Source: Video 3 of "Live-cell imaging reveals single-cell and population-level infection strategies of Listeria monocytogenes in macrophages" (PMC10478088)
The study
The authors infect mouse macrophages with fluorescent Listeria monocytogenes and use time-lapse confocal microscopy to follow individual bacteria and host cells, asking how bacterial virulence gene activity relates to the fate of each bacterium.

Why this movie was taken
It follows a virulence gene reporter during infection. RAW 264.7 macrophages (brightfield, grey) were infected at a low dose (about one bacterium per four host cells) for 45 min, washed, and put in medium with gentamicin, which acts on bacteria outside the cells; 0 h is this point. The bacteria carry dsRed (red, marks the bacteria regardless of the reporter) and GFP driven by the hly promoter (green, reports activity of the promoter of the gene for listeriolysin O, controlled by the regulator PrfA). Red and green together look yellow. Single merged panel; printed clock from 0.0 to 3.9 h in the frames supplied (the caption says 0-5 h). Scale bar 10 µm.

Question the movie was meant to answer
How does the hly reporter signal of individual bacteria behave over time, and does it relate to what becomes of each bacterium?

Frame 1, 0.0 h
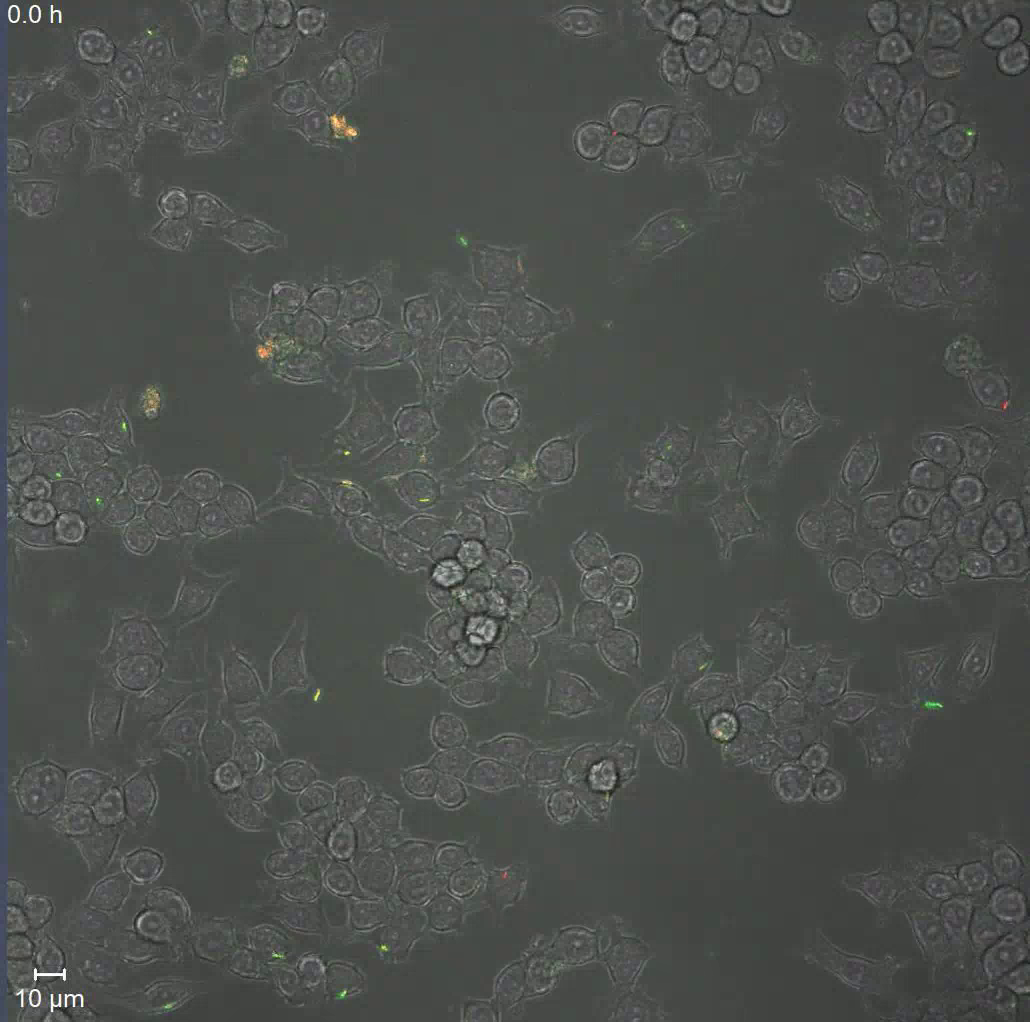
Macrophages engulf Listeria into phagosomes, which acidify and fuse with lysosomes to kill the bacteria. Listeria counters with listeriolysin O, a pore-forming toxin encoded by hly and controlled by PrfA. From other work, the toxin breaches the phagosome membrane, and bacteria that reach the cytosol multiply there and move on actin. The experiment asks whether hly promoter activity differs between bacteria and goes with death, persistence or growth. dsRed should mark each bacterium, while GFP reports promoter activity, with a lag and a memory because GFP usually persists after transcription stops.

At the start, infection is sparse, as the low dose predicts: most macrophages carry no visible bacteria, and the rest have only one or a few rods. The population is already mixed. Many rods carry strong GFP, some show GFP and dsRed together, and a few show dsRed almost alone, so the reporter was active in many bacteria before this frame, during uptake or possibly in the inoculum. Rods over macrophages are probably internalised, but one plane cannot prove it or separate phagosome from cytosol. A few lie in cell-free gaps, where gentamicin can reach them. The granular, mixed-signal clumps are probably dying cells or autofluorescent debris, not bacterial colonies.

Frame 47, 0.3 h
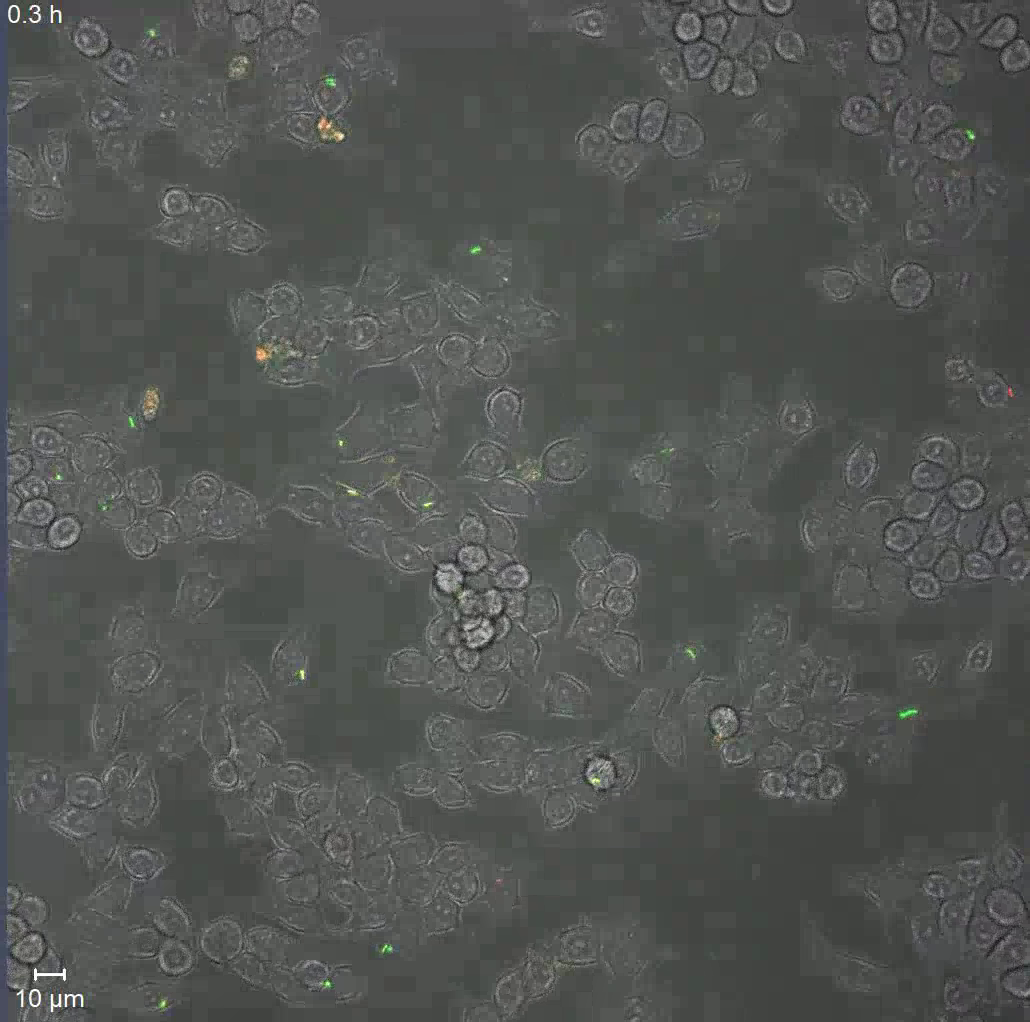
The infection is still in its early phase: the macrophages are handling bacteria already present, with no clear sign of bacterial multiplication. About a quarter of an hour is shorter than a typical Listeria generation inside cells. The rods remain mostly single or in small groups, and most shift by a few micrometres, the freest ones by 8-10 µm. At under 1 µm per minute this fits host-cell movement or drift rather than sustained actin-driven travel.

The hly reporter stays strong in most visible rods. A GFP-positive rod over the lower macrophages loses much of its dsRed share, which may reflect continued promoter activity or GFP maturation; the balance in the central cluster changes no more than it fluctuates from frame to frame. Focus could contribute, as it may for the GFP-positive rod that comes into view on a macrophage beside the bright clump. The far-right dsRed-dominant rod persists without visible GFP gain. A second, in a lower macrophage, stays without GFP but dims; a third, between rounded macrophages, is lost from view, which alone does not show killing.

A rod that looked free in a gap now lies at a macrophage's edge, so it may have been under a thin protrusion or only recently contacted.

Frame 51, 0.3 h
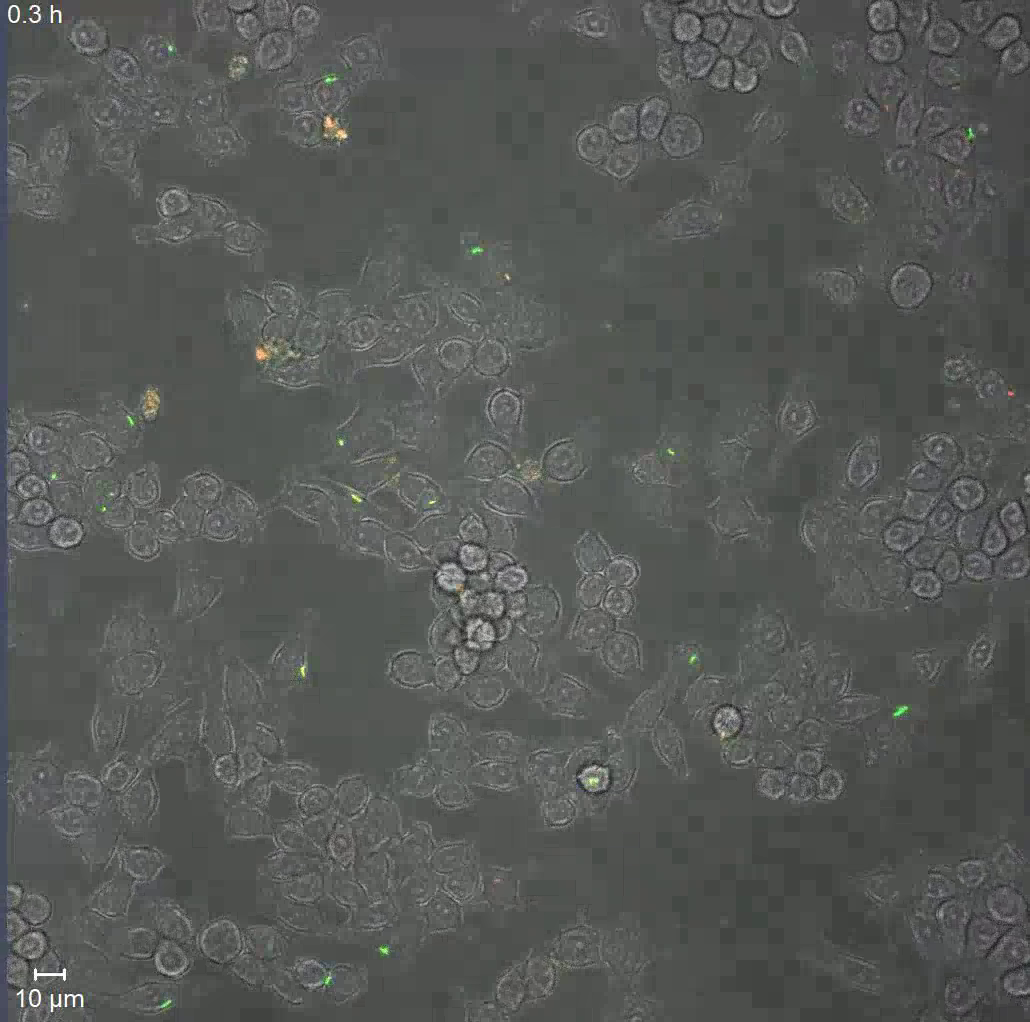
The macrophages are still carrying and repositioning their bacteria, and nothing shows multiplication or a change of fate. The clock has not advanced by a full tenth of an hour, so a few minutes at most have passed, too little for division or for much new GFP to be made and mature.

Most rods turn or shift slightly as their host cells change shape; the rod in the bright rounded macrophage moves along with that cell. One GFP-positive rod in the upper-left cell group travels farther, roughly 10 µm in total, but reverses direction partway. That fits host-cell movement or vesicle transport better than steady actin-driven travel, although early cytosolic motility cannot be excluded without an actin marker.

The reporter remains heterogeneous: GFP-bright rods stay bright, and the dsRed-dominant rod at the far-right edge gains no visible GFP. A small dual-signal particle near the central-upper cells becomes more dsRed-weighted, and faint dsRed spots come into view among the upper-right macrophages. Focus could explain both, so neither shows the hly promoter switching off.

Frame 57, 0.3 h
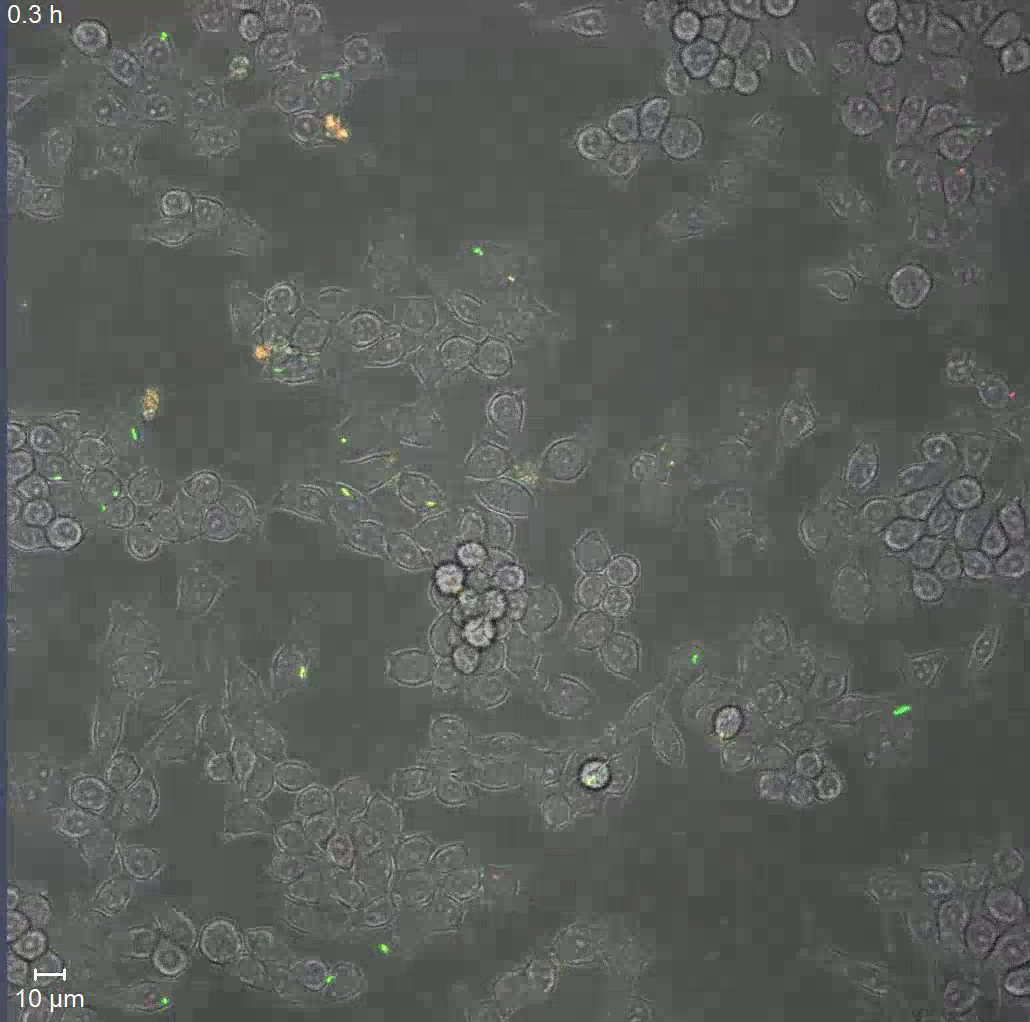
The macrophages are still carrying and shifting their bacteria, with no sign of multiplication, killing or a switch in hly expression. Only minutes have passed, since the clock still reads 0.3 h.

Most rods move at most a few micrometres. The GFP-positive rod in the upper-left cell group moves about 4 µm early in the interval and then stays nearly still. This stop-and-go movement again suggests host-cell shape change or vesicle transport, though it cannot rule out an early cytosolic bacterium. The rod beside the bright clump at the left cell cluster drifts a similar distance along the cell edge.

A second GFP spot becomes clear in a macrophage of that left cluster. It was faintly present before, so it is more likely a neighbour coming into focus than a new daughter. The upper-right rod fades to a smear as its host's outline also changes, so focus or tilt explains this better than lost promoter activity, especially because GFP is usually stable. The far-right dsRed-dominant rod still gains no visible GFP.

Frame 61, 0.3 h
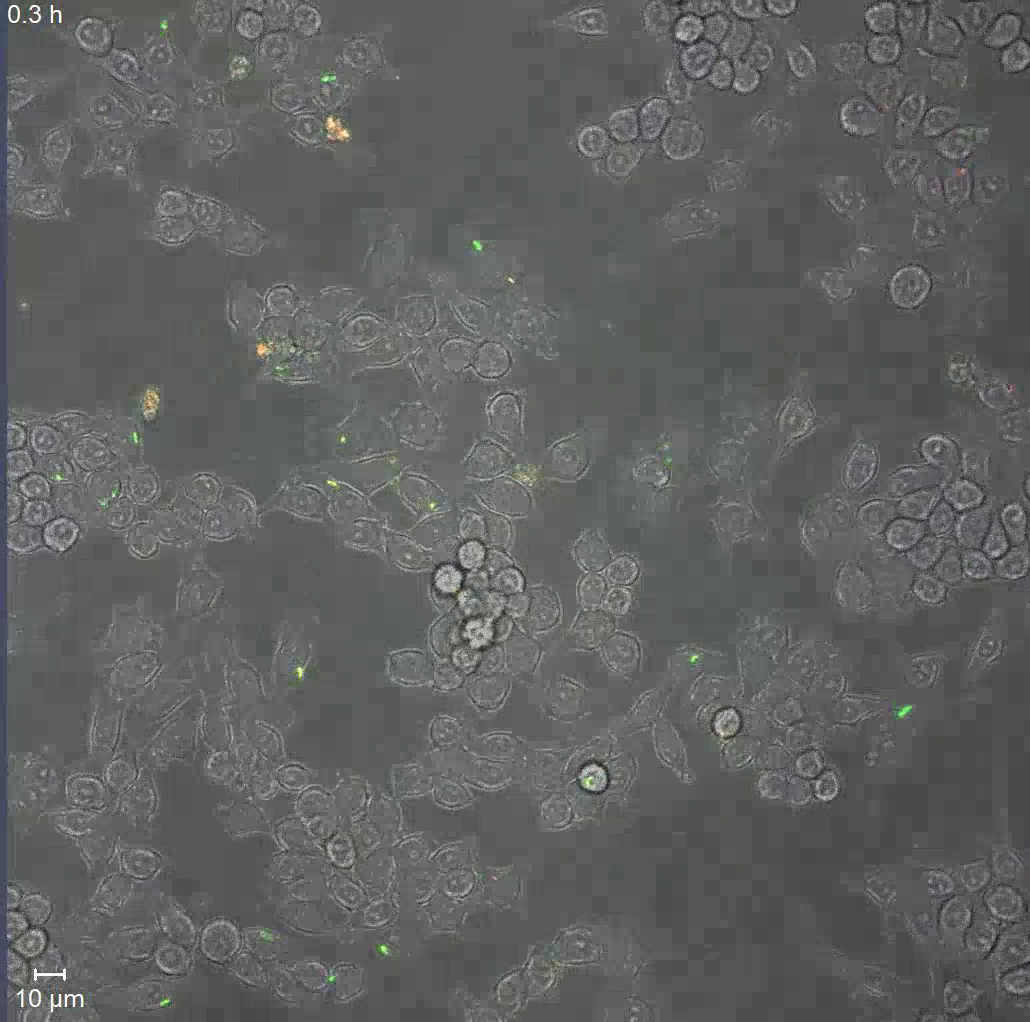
The macrophages continue to carry and turn their bacteria, with no convincing division, killing or change in hly expression in the few minutes covered.

In the central cluster, one rod with both signals travels steadily about 5 µm along a macrophage border, while the second barely moves but rotates. Since the cell outlines beside the moving rod also change, phagosome transport or host-cell movement probably accounts for it. A cytosolic bacterium starting to move on actin could do the same, so sustained travel would be needed to tell. The upper-left GFP-positive rod pauses, then shifts about 4 µm, repeating its stop-and-go pattern. In the left cluster, the two GFP spots draw closer together, which fits separate bacteria carried within the host better than daughters parting.

A GFP-positive rod emerges over the lower macrophages, and small dual-signal spots on a right-of-centre cell look more GFP-weighted; changing focus could explain both. The far-right dsRed-dominant rod looks dimmer but still gains no visible GFP.

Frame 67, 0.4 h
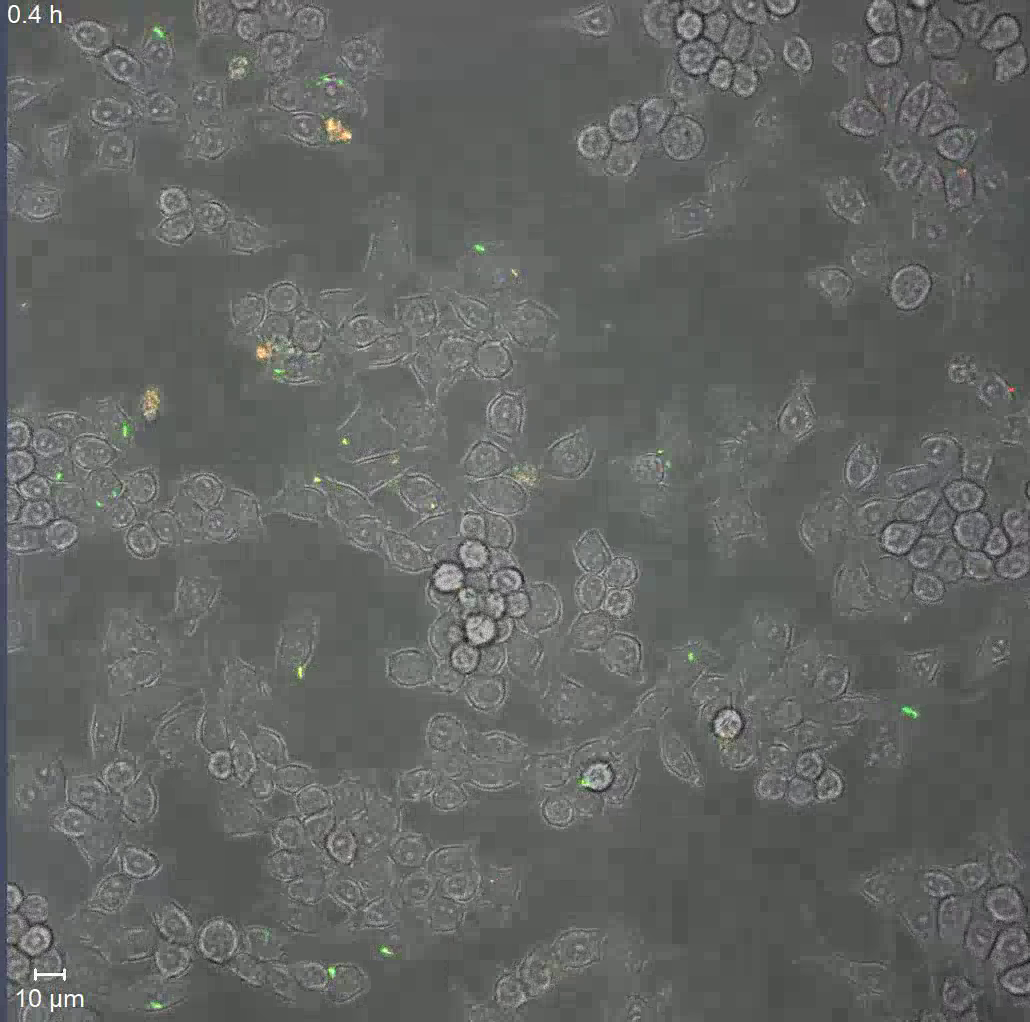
The macrophages are still moving captive bacteria around, with no convincing division, killing or switch in hly expression.

In the central cluster, the dual-signal rod that was travelling along a macrophage border pauses, then moves another 4-5 µm in one abrupt step. That halting course fits vesicle transport or host-cell movement better than steady actin-driven travel, but does not exclude a cytosolic bacterium. The rod beside the bright clump drifts about 4 µm toward the left cluster as the cell edge there changes shape. The paired GFP spots there separate slightly again; with their earlier approach, this favours independently carried bacteria over newly parted daughters.

The GFP-positive rod on the bright rounded macrophage now sits at its rim while the cell shifts the other way. This weakens my earlier reading that it moves with that cell: it may be attached outside or lie in an underlying neighbour.

The far-right dsRed-dominant rod still gains no visible GFP. A faint upper-right dsRed spot is no longer visible, possibly because it left focus.

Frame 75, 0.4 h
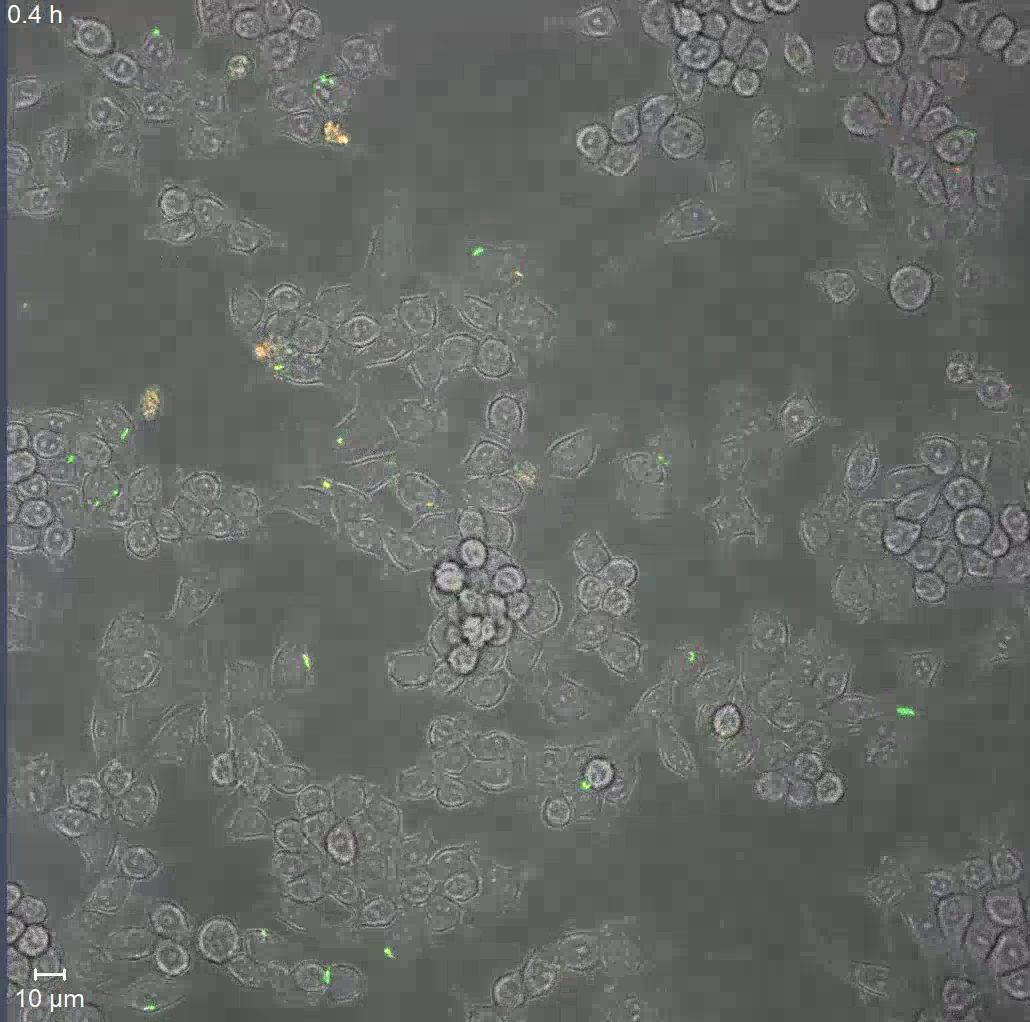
One macrophage in the left cluster is relocating its bacterium with unusual persistence: a GFP-positive rod travels about 7 µm in mainly one direction over a few minutes, then slips back slightly. The paired GFP spots nearby barely move, so whole-cluster drift cannot explain it. Directed vesicle transport or local host-cell movement is probable, but this is also a reasonable candidate for a cytosolic bacterium beginning actin-driven travel, which this reporter cannot confirm. In the lower-left elongated macrophage, a bright rod shifts about 4 µm along the cell as it turns.

The far-right dsRed-dominant rod fades almost completely without gaining GFP. Killing with loss of dsRed is possible, but it dimmed before and may be leaving focus. Conversely, GFP begins to return faintly at the rim of the upper-right macrophage where a bright rod had blurred out minutes earlier, as the cell's outline sharpens. The same bacterium is probably coming back into focus, which argues that its earlier fading was not loss of promoter activity. A dsRed-dominant bacterium just beneath that macrophage shows no GFP. No division is convincing.

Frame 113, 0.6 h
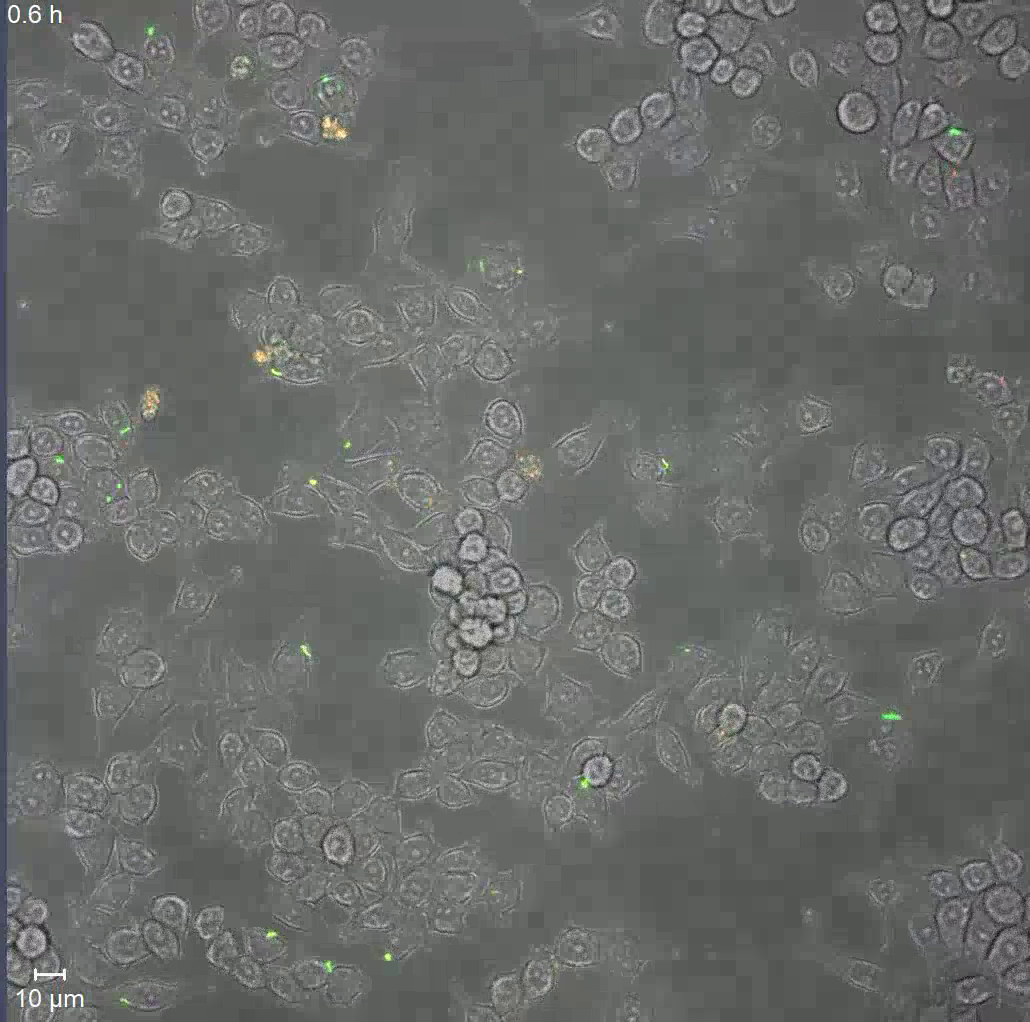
Two host macrophages divide before any bacterium convincingly does. A large rounded cell near the upper-right groups and another in the lower-left row each pinch into two smaller cells, which fits mitotic rounding followed by cytokinesis in this proliferating line. Neither carries a visible rod.

The reporter meanwhile changes in opposite directions in two macrophages. In a lower macrophage that held a dsRed-only rod, the spot had become very faint; from about 0.45-0.5 h a spot in the same host shows GFP as well as dsRed. Late hly activation with GFP maturation fits, although a neighbour entering focus is not excluded. In the central cluster, the rod that stayed in place inside its macrophage loses nearly half its GFP while dsRed holds, so focus does not explain it. GFP is usually stable, so promoter shutdown alone would not dim it this fast in a bacterium that is not dividing. Acid in the phagosome, which dims GFP more than dsRed, or bacterial damage is likelier.

The far-right dsRed-dominant rod is visible again without evident GFP, so its fading was probably loss of focus. The rod with the macrophage isolated in the lower-left gap only turns and shifts a few micrometres.

